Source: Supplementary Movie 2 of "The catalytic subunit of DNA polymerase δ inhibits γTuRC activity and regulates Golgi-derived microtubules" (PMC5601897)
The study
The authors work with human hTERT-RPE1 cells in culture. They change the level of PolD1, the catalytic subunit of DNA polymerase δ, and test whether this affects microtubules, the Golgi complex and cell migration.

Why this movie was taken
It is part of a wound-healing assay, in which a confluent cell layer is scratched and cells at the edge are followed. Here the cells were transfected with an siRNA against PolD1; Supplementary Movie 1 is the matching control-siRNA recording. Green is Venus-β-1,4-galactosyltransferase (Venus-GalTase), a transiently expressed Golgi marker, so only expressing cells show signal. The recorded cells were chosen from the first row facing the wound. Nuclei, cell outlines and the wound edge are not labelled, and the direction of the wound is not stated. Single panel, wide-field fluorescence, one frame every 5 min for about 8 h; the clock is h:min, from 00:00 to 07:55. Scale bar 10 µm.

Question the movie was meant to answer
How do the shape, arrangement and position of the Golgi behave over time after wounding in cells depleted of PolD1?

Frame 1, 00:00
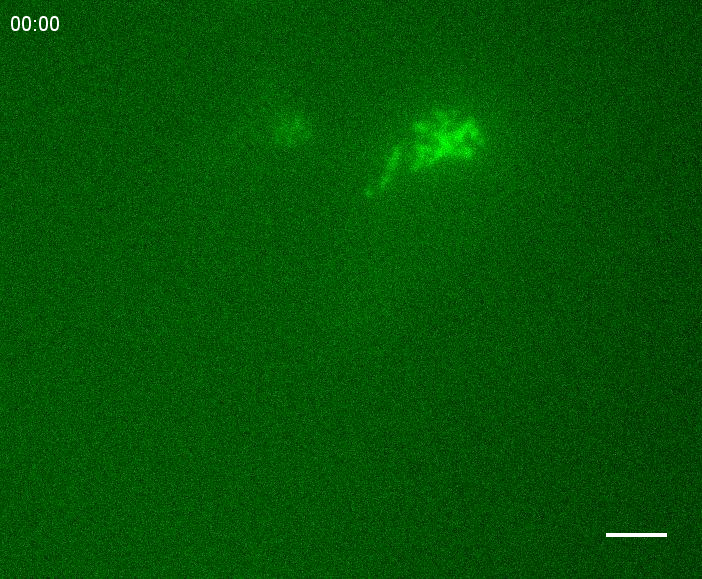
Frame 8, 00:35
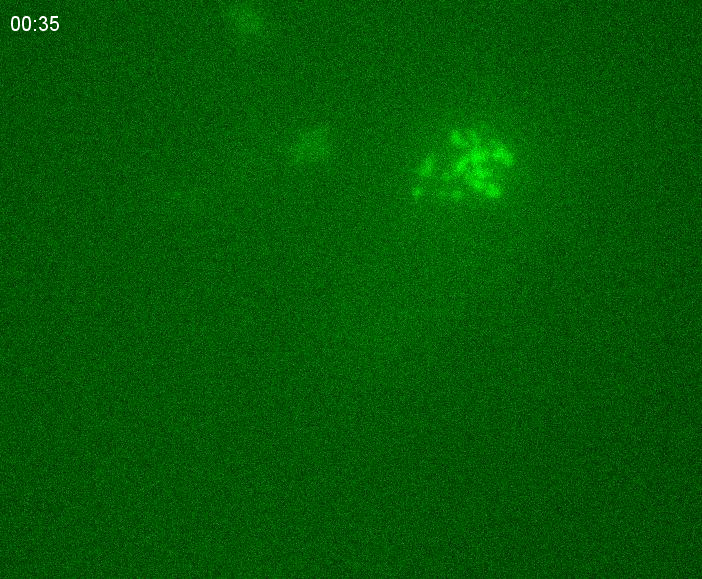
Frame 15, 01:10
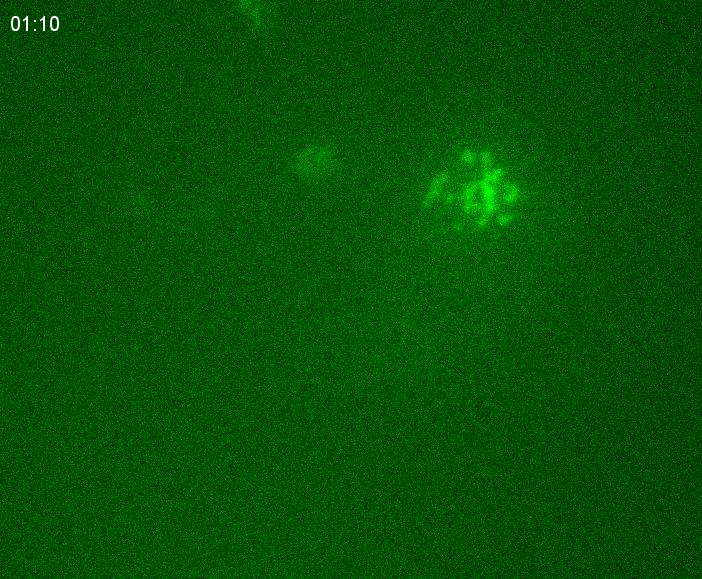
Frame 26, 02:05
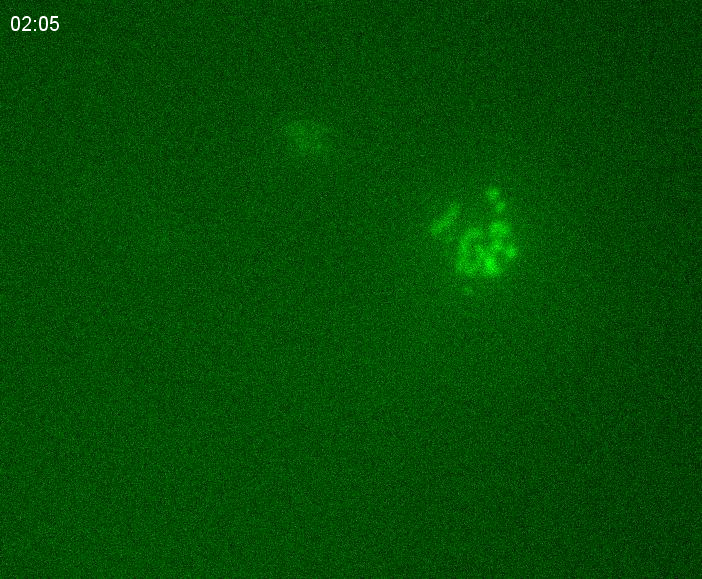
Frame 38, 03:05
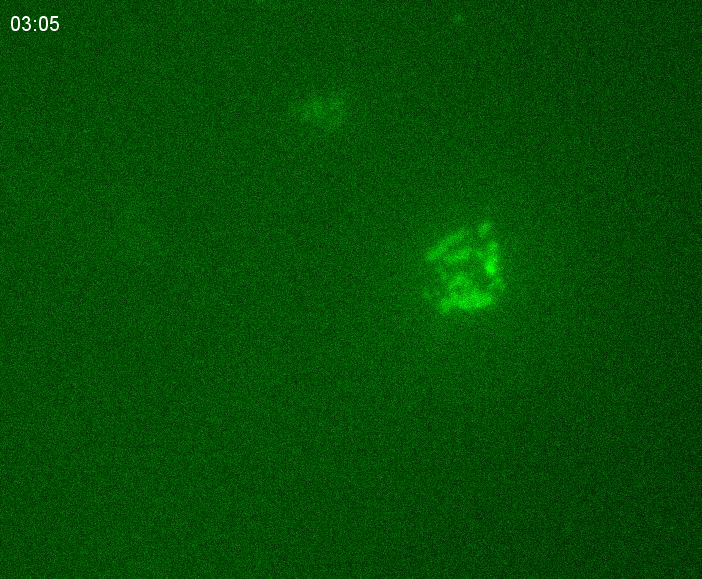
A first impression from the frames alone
The Golgi may rotate as a unit by about a quarter turn while the cell changes heading. Seen: the rod starts on the side of the core facing the cell's long taper. It passes along the flank and by 03:05-03:20 lies on nearly the opposite side from the direction of travel. This is roughly 90-100 degrees of clockwise orbit in about 3 h by eye, with rod-core distance falling from about 11 to 7-8 µm. From about 01:05 the rod's own long axis turns the same way, by roughly 40-50 degrees. Orbit and self-turn in one sense look more like rotation of a connected assembly than random stack shuffling. The Golgi's path also curves clockwise by a comparable amount, though its first leg is partly shared with the neighbour. Known: nuclei and centrosomes can rotate in migrating cells, driven by dynein or actin flow. Inference: loosely linked stacks may share a rotating scaffold (centrosomal microtubule array, nucleus or whole cell body). The notes describe the rod joining and splitting but not this turn.

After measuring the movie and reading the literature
Golgi turns as one loosely connected body
In the one PolD1-depleted wound-edge cell recorded, the whole Golgi pattern, and not only its outlying rod, turned clockwise by roughly 20 to 47 degrees in the first two hours, depending on the measure, while it stretched and its path swung round towards the wound.

When a cell at a wound edge polarises, its Golgi moves to the wound-facing side of the nucleus. The first reader suspected from one outlying rod that in this PolD1-depleted cell the Golgi also turns as a unit by about a quarter turn. A net turn is present, in the 1 of 1 resolvable cell, but it is smaller, looser and mostly over by two hours.

Limits first. Nucleus and centrosome are unlabelled, depth is missing and there is one cell per condition, so cause, carrier and any PolD1 link are untested. Matching frame 1 directly with frame 26 fails (best -25 degrees), so the summed 47 degrees is not verified end to end. Individual spots and spot pairs turn more slowly, equivalent to about 18-28 degrees, although the tracker is accurate on synthetic turns. After frame 26 the turn is weak: direct matching gives 0 degrees to frame 36 and 15 to frame 41. This is not a rigid body.

What stands: in frames 1-26, 25 of 26 steps are clockwise and the sign flips with mirroring and reversed time. Direct comparisons across 45-65 minutes give 20-25 degrees, agreeing with the summed steps. Core and periphery turn alike, removing any quarter leaves 41-50 degrees, and 19 of 21 spots and 193 of 236 pairs go clockwise. The measured stretching alone would fake at most 9 degrees. The rod overstates matters: it orbits 80-85 degrees as it draws in, and its axis turns about 27 degrees in frames 12-26.

Meanwhile the Golgi's path bends about 100 degrees in the same sense, ending towards the edge drawn in Fig. 7b. Path and pattern therefore share a sense but not an amount. The likeliest reading, an inference, is a loosely tethered Golgi carried round or with the nucleus, with slip; rolling or tilting remains possible. No nuclear void was seen at the arc centre.

The control cell shows no clear repeat, but its Golgi is too compact to be a fair absence.

The paper says the depleted Golgi "mostly maintained its structure", which fits; no turn was found in its text, Fig. 7 or searched supplements. The nearest opened paper shows Golgi tubules sliding round the nucleus in RPE1 cells; others show nucleus-Golgi axis rotation and nuclear rotation with cytoplasmic flow. What is left is one measured whole-Golgi turn: a new case of a known kind. Nuclear texture and centrosome labels in three dimensions, in many cells, would decide it.

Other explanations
1. Only the rod moves, the rest shuffles. Against: turn survives without the rod's sector; 19 of 21 spots and 193 of 236 pairs clockwise. For: individual spots are slower than the summed turn. 0.05.

2. Stretch or tilt over a curved nucleus, seen in projection. For: about 1.6-fold vertical stretch, rod orbit larger than pattern turn, slower spots. Against: strain alone gives at most 8.7 deg of the 47 in four surrogates; fitted strain leaves 43. Some contribution likely; as sole cause 0.2. Out-of-plane rolling cannot be tested here.

3. Whole-cell turning. Against, weakly: glow keeps its peak near 210-240 deg in frames 1-60; it is dim and mixed with uneven illumination. 0.15.

4. Stage or method bias. Against: mirror and reversal flip sign; synthetic static images give no turn; late frames go the other way, -29 to -42 deg, uncertain because of shape change. Under 0.03.

5. PolD1-specific effect. Untested: one cell per condition, and the control Golgi is too compact for a fair comparison.

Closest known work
Nearest: PMC7290758 (opened, passages). RPE1 cells; rapid directional sliding of Golgi tubules along the nuclear perimeter, with perinuclear microtubules. Same cell type and possibly the same geometry. Left as new: a net turn of the whole Golgi pattern over about 2 h in one wound-edge cell.

PMC8963884 (opened, passages): RPE1 nucleus-Golgi axis rotates towards local Cdc42 activation in about 3 h; measures the bearing, not the Golgi's internal turn.

PMC12387757 (opened, passages): Caco-2 nuclei rotate clockwise with cytoplasmic circulation, driven by actomyosin; different cell type, isolated cells, no wound.

PMC12058119 (opened, passages): HT1080 wound-edge Golgi disperses then reassembles; no rotation in passages read.

PMC6373915 (opened, passages): nucleus-Golgi vectors. PMC10942803 (opened, passages): static left-right Golgi bias.

Ten searches of open titles and abstracts found no tracked whole-Golgi in-plane turn at a wound edge; that is a limited search.

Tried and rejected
First spot tracker (75 tracks, 46 clockwise, median -0.26 deg/step) picked up background at a low threshold; redone with intensity cut-offs. Direct 1-to-26 match gave -25 deg: arrangement too altered to support or verify the 47 deg sum. Lag-5 registration ran higher, about 69 deg by frame 46. Rod axis after frame 27 dropped. Control end-phase turn, +45 one-step and +30 to +37 lag-3, not counted because the blob changes shape; its late spots are 7 of 9 clockwise, but only 2 early spots could be tracked. Late counter-turn of the main cell not counted (crescent formation). Search for a dark nucleus at the arc centre found none. Neighbour-corrected heading noisy.

